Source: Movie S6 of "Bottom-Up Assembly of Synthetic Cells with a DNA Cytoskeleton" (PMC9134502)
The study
The authors build artificial cytoskeletons from DNA tiles that self-assemble into filaments, enclose them in giant unilamellar lipid vesicles (GUVs) as synthetic cell models, and test what the filaments do there. No living cells are involved.

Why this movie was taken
It belongs to the part on filaments linked to the inner GUV membrane. Single-tile (st) filaments carry a DNA overhang that binds cholesterol-tagged DNA in the membrane (st-chol). In the related figure, GUVs hold 1 µM st-chol filaments and are deflated osmotically (outside/inside 600/300 mOsm) to give excess membrane area; the filaments are then reannealed. Movie S7 is the counterpart without the cholesterol link. Imaging is presumably confocal. In the paper, filaments carry Cy3 (shown orange) and membrane lipid Atto488 (shown green); which channels appear here is not stated. Title-card frames contain no data. Frame interval and scale are not given.

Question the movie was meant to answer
What shape do deflated GUVs with membrane-linked DNA filaments have, and how does it behave over time?

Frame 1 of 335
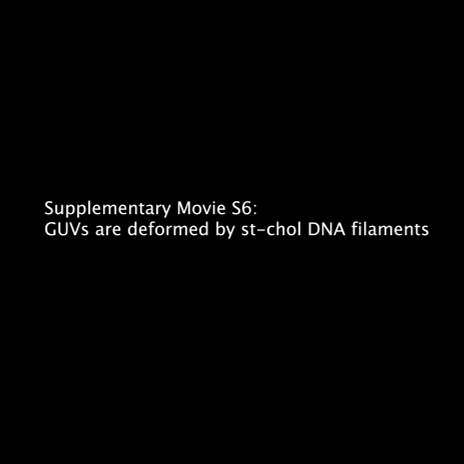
The system is a stripped-down model of a cell cortex: a giant lipid vesicle whose inner membrane face is lined with DNA filaments. Short DNA strands fold into tiles, and the tiles join through sticky ends into filaments far stiffer than a single DNA duplex. An overhang on the tiles pairs with cholesterol-tagged DNA, whose cholesterol inserts into the bilayer and holds the filaments against the membrane. There are no motors and no ATP, so any shape change must come from osmosis, assembly and binding, membrane and filament elasticity, or thermal motion.

A taut spherical vesicle has little area to spare for bending. Raising the outside to 600 mOsm against 300 inside draws water out, and volume could fall by about half while membrane area stays nearly fixed. Reannealing, which melts and re-forms the filaments, then lets them assemble on a slack membrane. The test is whether this bound layer imposes and holds a non-spherical shape, or whether the membrane still fluctuates freely; deflation alone can also deform vesicles, so the unlinked counterpart in Movie S7 matters.

Only the title card is present, so the vesicles' state is still unknown. Its statement that filaments deform the GUVs is the authors' conclusion, not yet evidence.

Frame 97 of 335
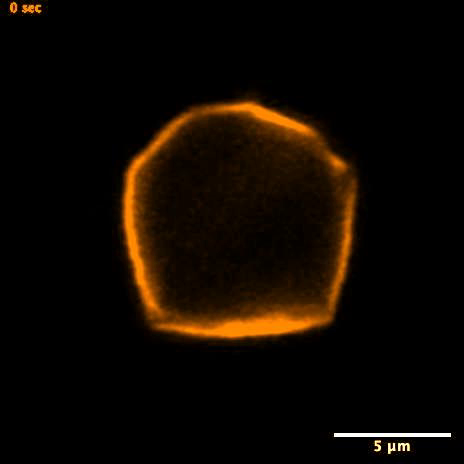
The DNA filaments have formed a shell on the inner membrane, and the deflated vesicle, about 10 µm across, is already faceted at the clock's zero. The signal is probably the Cy3 filaments: it is concentrated at the rim while the lumen is nearly dark, as expected if cholesterol anchoring has drawn most of them out of solution.

The rim runs in nearly straight stretches, several micrometres long, that meet at distinct corners. A fluid bilayer alone tends to smooth out such corners because sharp bending costs energy. Stiff filaments, probably bundled or packed side by side, could flatten the membrane they cover and confine bending to gaps between patches. The coat is uneven, with dense flat stretches and a weaker section near one corner, which fits that idea, although membrane tilted in the optical section could also thicken the signal. One snapshot cannot distinguish a held shape from a passing fluctuation.

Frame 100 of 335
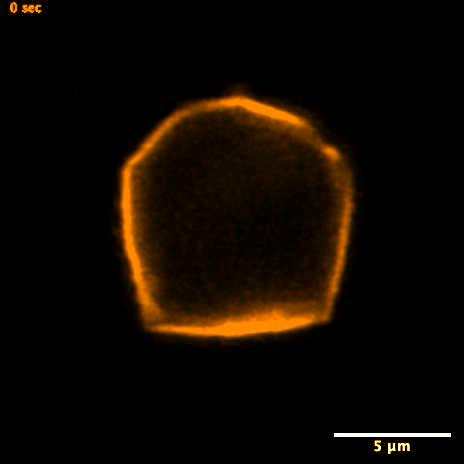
The filament-lined membrane keeps its facets while the whole vesicle jostles slightly, which suggests stiff plates joined by softer hinges. The clock still reads zero, and with five images per displayed second only about 0.4 s has passed. The densely coated facet next to the apex stays straight, and the broad base keeps a gentle outward bow of about half a micrometre, so the base is a stiff curved plate rather than a flat one. Both keep roughly their lengths, although the base tilts by one to two degrees and partly swings back. The upper corner on the side opposite the weak section becomes sharper, while the thinly coated corner becomes rounder, so bending seems to concentrate where the facets meet.

Thermal motion of a slack, deflated vesicle is enough to explain shifts of only a few tenths of a micrometre. Slight rotation or drift through the optical section could also alter the corners. The persistence of the facets argues weakly against a passing fluctuation, but the interval is too short to show that the filaments hold the shape.

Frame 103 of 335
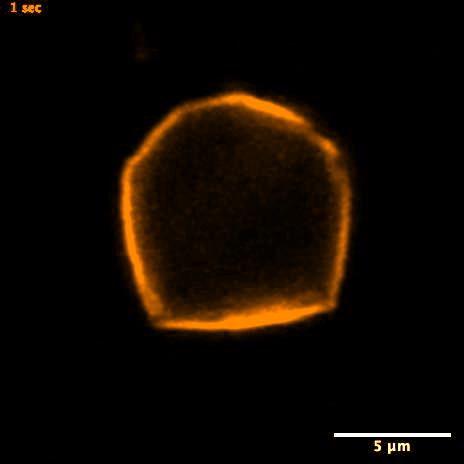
The dense filament plate at the vesicle base rocks as one stiff, slightly curved unit, which supports the hinge picture. Over about 0.6 s its tilt grows by about two degrees and then starts to fall back, while its length and outward bow barely change. The end of the base below the thinly coated side rises by about a third of a micrometre, roughly half of it shared with drift of the whole vesicle. The densely coated facet beside the apex keeps nearly its old angle, so the extra tilt is taken up at the basal corners. The base swung back after its earlier tilt, so this is probably more thermal rocking than directed remodelling.

The thinly coated upper corner sharpens and then rounds again as the clock reaches 1 s, and the weak stretch beside it now looks more continuous. A sparse coat there would bend easily, but fluctuation through the optical section could do the same. The lumen stays nearly dark, giving no sign that filaments detach during this motion.

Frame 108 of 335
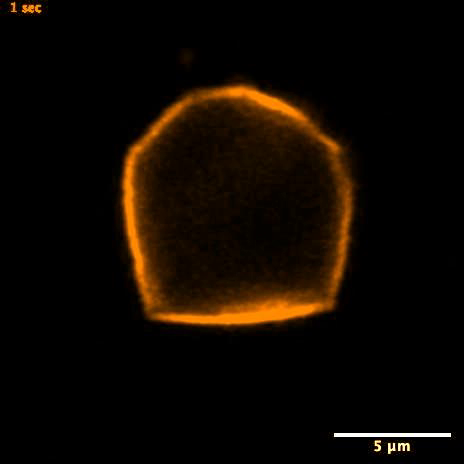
The filament-lined membrane keeps flexing about the same polygon, so the shell looks more like a set of hinged plates in thermal motion than a shape in transition. Within the same displayed second the heavily coated wall swings by 0.1-0.2 µm and back. The roof rises by about 0.4 µm, roughly half of it drift shared by the whole vesicle. The back-and-forth argues against continued deflation or filament growth, and overall height and base length barely change.

Bending again gathers at the junctions. The shallow notch where the dense apex facet meets its thinly coated neighbour comes and goes, while the dense facet stays straight. The base loses some of its tilt, as expected for rocking, and keeps the same outward bow of about half a micrometre over its 7-8 µm length. A bow that does not change as the plate rocks is probably a resting curvature of the coated membrane rather than flexing at each swing. The single section cannot exclude slight rotation.

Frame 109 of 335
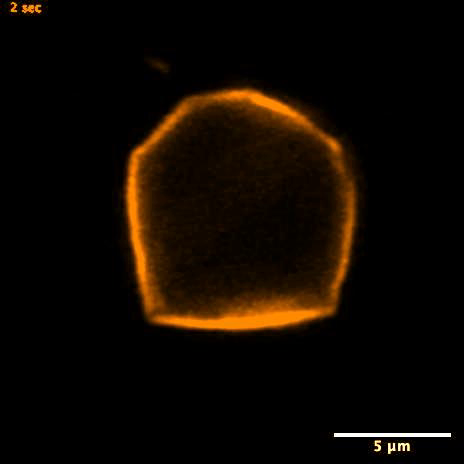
The filament-lined shell mostly moves as one body in this step: the base and the heavily coated side wall opposite the thin corner both shift by about 0.2 µm while their lengths barely change. Drift of the whole vesicle explains most of this, so the facets survive into the displayed second 2 without visible remodelling.

The remaining change is again at the junctions. The two upper corners opposite the weak section sharpen and the facet between them straightens, while the notch beside the dense apex facet fades. The base keeps the same gentle outward bow, so that bend is probably a lasting balance between plate stiffness and the membrane rather than a brief fluctuation. The persistent haze on its inner side suggests coated membrane slanting through the optical section, so part of its strong signal may not mean more filaments.

Outside, a faint rod-like particle, possibly a stray filament bundle, appears displaced by over 1 µm, if it is the same one, as expected for something freely diffusing.

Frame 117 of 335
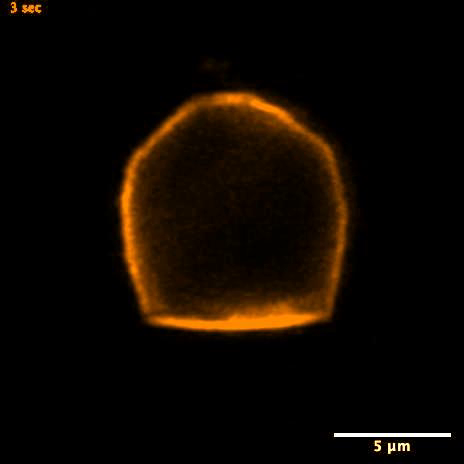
The filament coat bends more broadly here than fixed hinges would allow. Over about 1.2 s, the sharp upper corner opposite the weak section softens unevenly into a curve, and the heavily coated side wall below it bows outward, with its strongest bend now nearer mid-wall. The earlier picture of bending confined to junctions was therefore too strict. This wall probably behaves as a flexible sheet whose filaments share the bend, perhaps by sliding or turning within the fluid membrane, although slight rotation through the optical section could also blunt the corner.

The base levels almost fully, then tilts again and ends with a little less tilt than it began with, so it is still rocking. Its length and gentle bow persist, as does the dense facet beside the apex, and the notch bordering that facet has returned. The filament signal begins to fade, by about 15% along the thinly coated side wall. The lumen does not brighten, so bleaching or a shift of the optical section is likelier than filaments leaving the membrane. Overall width and height barely change, consistent with thermal shape changes at nearly constant volume rather than further deflation.

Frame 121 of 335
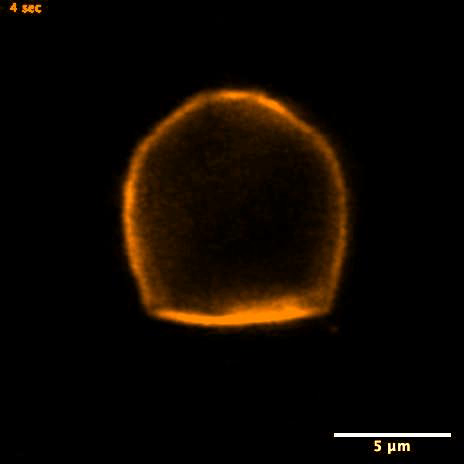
The filament coat is softer over the upper half of the vesicle than where the walls meet the base, at least over this 0.8 s. Both upper side corners stay visible until the last step, then round together as the displayed clock reaches 4 s, leaving the upper shell closer to a dome. The notch beside the dense apex facet also becomes shallower. Losing corners this quickly suggests elastic bending of the slack coated membrane rather than filaments disassembling, and the coat remains continuous. The side walls fade by about a tenth and the outlined area shrinks by about 2%, while the lumen shows no gain in signal. A small rotation or shift of the optical section could explain all of this, including the blunting of both corners at once.

The base plate tilts by about two degrees and levels again while keeping nearly the same length, so it is still rocking. It rises by about 0.2 µm with the whole vesicle, and its outward bow stays at about half a micrometre. Its two corners remain sharp throughout, so the base may be the stiffest part of the shell, though so short a time cannot show that these corners are permanent.

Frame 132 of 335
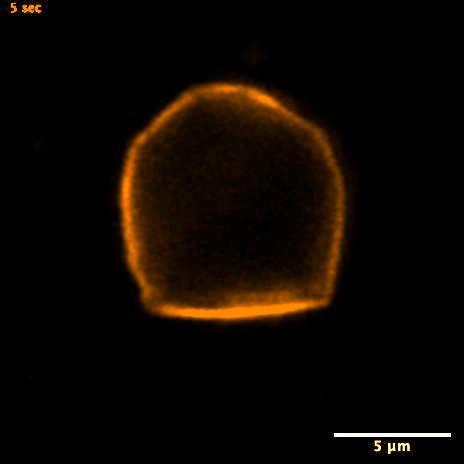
The filament-coated membrane regains corners it had lost, which shows that the softening was reversible elastic bending rather than a breakdown of the coat. The upper corner above the heavily coated wall sharpens, rounds and sharpens again by the displayed second 5, and the opposite shoulder also becomes more angular. Bending returning to the same places suggests that the coat keeps preferred bend sites, probably gaps or overlaps between filament patches, although rocking through the optical section could contribute.

The base first levels, then tilts by about three degrees, and partly levels again at the last step, with its length almost unchanged. Its inner haze thins in that step too, so the base is probably also rocking out of the section.

The basal corner below the heavily coated wall breaks into a small double bend, with the wall pinched just above it. The bend weakens and returns within about 0.6 s, so membrane there probably buckles locally as the base rocks. Overall height hardly changes, so there is no sign of further deflation, and the side walls stop fading.

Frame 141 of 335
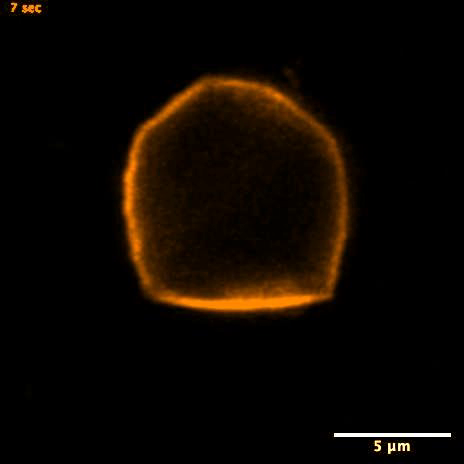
The filament coat relaxes a local buckle and shifts its bending to the apex, again behaving as an elastic sheet in thermal motion. The double bend above the basal corner largely disappears as the clock reaches displayed second 6, and only a faint kink shows there later, so it was a brief wrinkle of slack membrane rather than a lasting fold. The base tilts again and levels only near second 7, with its length and bow almost unchanged.

Over the last second the apex becomes a sharper peak on the side of the heavily coated wall, and the corner above that wall stays angular. The once dense apex facet, which has been fading for several seconds, dims by a further 14% and curves outward while haze appears on its inner side. Over the same time the facet between the peak and the heavily coated wall brightens by about 16%. Bleaching cannot brighten one facet while another dims, so the shell has probably turned slightly in the optical section, although filament rearrangement could contribute. Part of the apex facet's earlier density may therefore have been geometry. The vesicle drifts by about 0.3 µm, but its width and height hold, consistent with constant volume.

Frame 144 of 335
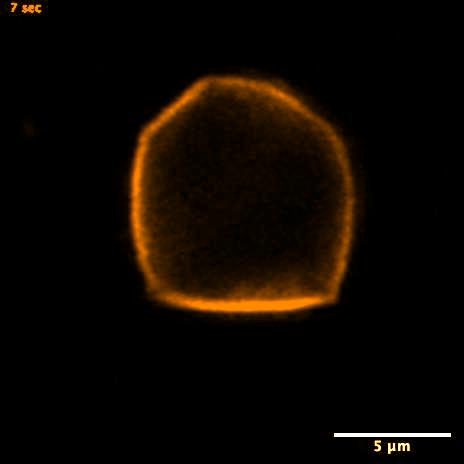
The filament shell holds its faceted outline through this short stretch of displayed second 7, and most of the movement is drift with a little flexing. The walls and base shift about 0.2-0.3 µm away from the heavily coated side, while the apex peak moves only about half as far, so the vesicle leans slightly rather than translating as one rigid body. The facet between that peak and the corner above the heavily coated wall stays straight at roughly 3.5 µm, and both ends stay angular. These bend sites have now lasted through the motion, which fits a coat with preferred hinges.

The roof on the other side of the peak behaves differently: it briefly flattens, with a second corner at its far end, then curves again. This stretch is probably more flexible or rocking through the optical section. The base loses a little of its inner haze and stays level to within about a degree, keeping its length. Nothing suggests filament loss or further deflation.

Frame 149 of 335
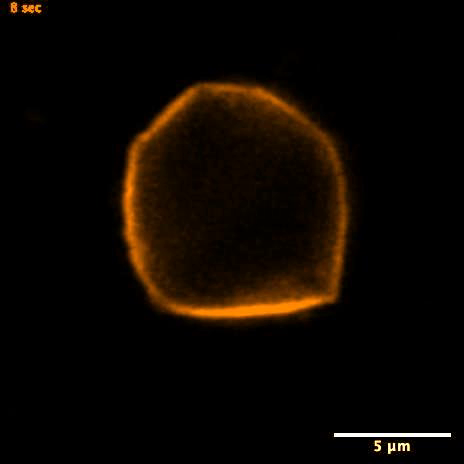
The filament coat moves bending between corners instead of changing shape overall, again behaving like an elastic sheet on slack membrane. The basal corner below the heavily coated wall opens into a broad curve by displayed second 8, partly sharpens, then rounds further at the last step, while the lower wall bows outward. The other basal corner stays sharp and nearly in place, so the base pivots about it and tilts with its length little changed. The two basal corners are therefore not equally stiff, perhaps because the filaments are packed differently, although rocking through the optical section could blunt one side.

Where the facet meets the top of the heavily coated wall, a small inward notch appears, weakens and returns. A taut membrane would resist such a dent, so excess area is still available. The flat roof and its second corner also return, making this a recurrent bend site rather than a chance wrinkle. Height and width barely change, so further deflation is unlikely.

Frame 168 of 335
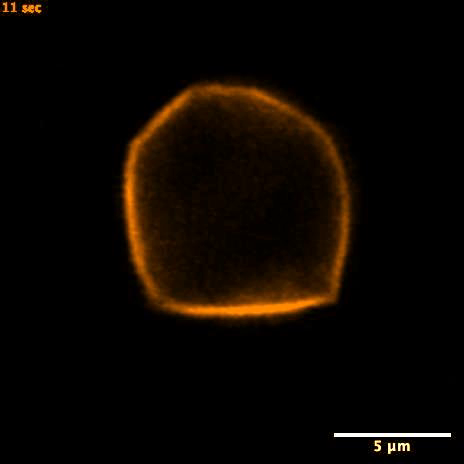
The filament coat keeps switching between angular and rounded bends at the same sites, as expected for an elastic shell fluctuating around a preferred faceted shape. The basal corner below the heavily coated wall sharpens by displayed second 9, stays angular into second 10, broadens again, and then resharpens late in second 11. Its earlier rounding was therefore a temporary state, while the opposite basal corner stays sharp throughout. That contrast supports unequal local stiffness, perhaps from different filament packing, though rocking through the optical section remains possible.

At the top of the heavily coated wall, the notch fades, returns and fades again, leaving one clean corner beside a straight facet. The roof alternates between a peak and a flatter stretch, and the thinly coated shoulder ends rounder. The base keeps its length, bow and slight tilt. With width and height almost constant and the coat continuous, these reversals again favour thermal bending over further deflation or filament disassembly.

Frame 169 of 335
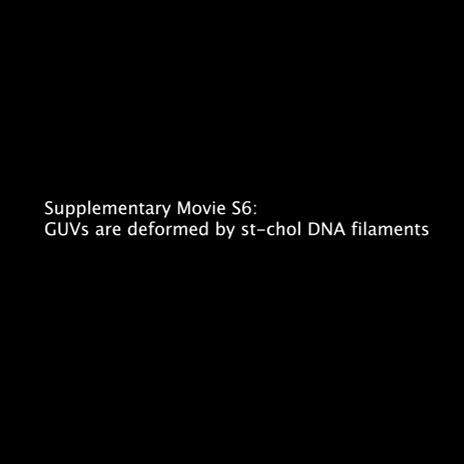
The vesicle cannot be followed past displayed second 11, because the title card has returned and carries no data; the loss of signal is an edit, not a collapse of the vesicle or release of its filaments. What follows may be a replay or another vesicle, so it should count as independent evidence only if the outline differs.

Over those 11 seconds, the filament-lined vesicle stayed non-spherical while its corners softened and sharpened repeatedly. Fluctuations about its mean outline were only about a quarter as large as the lasting departure from a circle, and the outlined area fell by only about 2%. The rim signal faded by about a fifth without the lumen brightening, so bleaching and a turning section are likelier than filament release. This fits an elastic DNA coat that biases where slack membrane bends without freezing it.

The faceting itself formed before recording began, so this section shows that the shape persists, not how it arose. In the unlinked counterpart, Movie S7, filaments tumble inside the lumen and the slack membrane wanders through smooth, changing ovals, without keeping facets. That supports the cholesterol link as what holds this shape, though it compares one vesicle of about 10 µm with one of about 22 µm.

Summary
Cholesterol-tagged DNA in the bilayer holds stiff DNA filaments against the inner face of an osmotically deflated vesicle, forming a passive cortex on slack membrane. The signal, probably Cy3 filaments, lines the whole rim and leaves the lumen nearly dark, so most filaments appear membrane-bound. The vesicle, about 10 µm across, is already faceted at displayed second 0.

Over the next 11 s the coat flexes without losing this form. The dense base, 7-8 µm long, rocks by a few degrees while keeping its length and a gentle outward bow. Upper corners are angular at 1 s, rounded into a dome at 4 s, and angular again by 5 s. A buckle near one basal corner disappears by 6 s; that corner rounds around 8 s and resharpens by 11 s. The outlined area falls by only about 2%. These reversals fit thermal bending of an elastic coat, with no sign of filament disassembly or further deflation. The rim fades by about a fifth overall, and the facet beside the apex by over 40%, but the lumen does not brighten. Bleaching and slight turning of the vesicle in the optical section probably explain this and may add to the apparent shape changes. After 11 s the title card returns and the same recording replays, so it adds no second vesicle.

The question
Answered for one vesicle. The filament-lined vesicle is a faceted, non-spherical body with a broad base and a many-sided roof (frames 97 and 103). This form persists while corners soften and recover (frames 121, 132, 144 and 168), so it is neither rigid nor freely fluctuating: outlines about 10 s apart still correlate at about 0.9. Movie S7, without the link, behaves differently. Its filaments tumble in the lumen, its membrane passes through smooth changing ovals, and outlines 10 s apart correlate at only about 0.4. Movie S5 shows linked filaments as patches on a round, apparently undeflated vesicle. Together they suggest that the link and spare membrane area are both needed to hold facets. The evidence remains correlative: one vesicle per movie, the S7 vesicle twice as wide and free to turn, and the deformation never seen arising. With RNA nanotubes, a few vesicles deformed with or without a membrane link (PMC12095062), so the link need not be the only route. More vesicles and imaging before and after deflation and reannealing would settle it.

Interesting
First, the base stays denser than the rest of the coat, and because its signal is near the display maximum its true excess may be larger. Filaments may have condensed into one stiff patch, giving the shell polarity. I am moderately sure of the asymmetry but not its cause: tilted membrane, dye orientation or contact with something unlabelled could contribute. Z-stacks, a lipid channel and rotated excitation polarisation would separate these.

Second, bends return to the same places after fading, such as the corner above the heavily coated wall. Gaps or overlaps between filament patches, like those visible in Movie S5, may act as hinges that store shape. I am moderately sure of the recurrence, less of the hinges. Contour tracking over minutes, with photobleached landmarks, would test whether bends stay with the same filaments.

Third, small notches and a buckle appear and vanish within about a second. They could mean the coat resists shear, unlike fluid membrane; confidence is low, since rocking could mimic them. Fast volumetric imaging, micropipette aspiration and cutting the filaments with DNase inside the vesicle would test this.

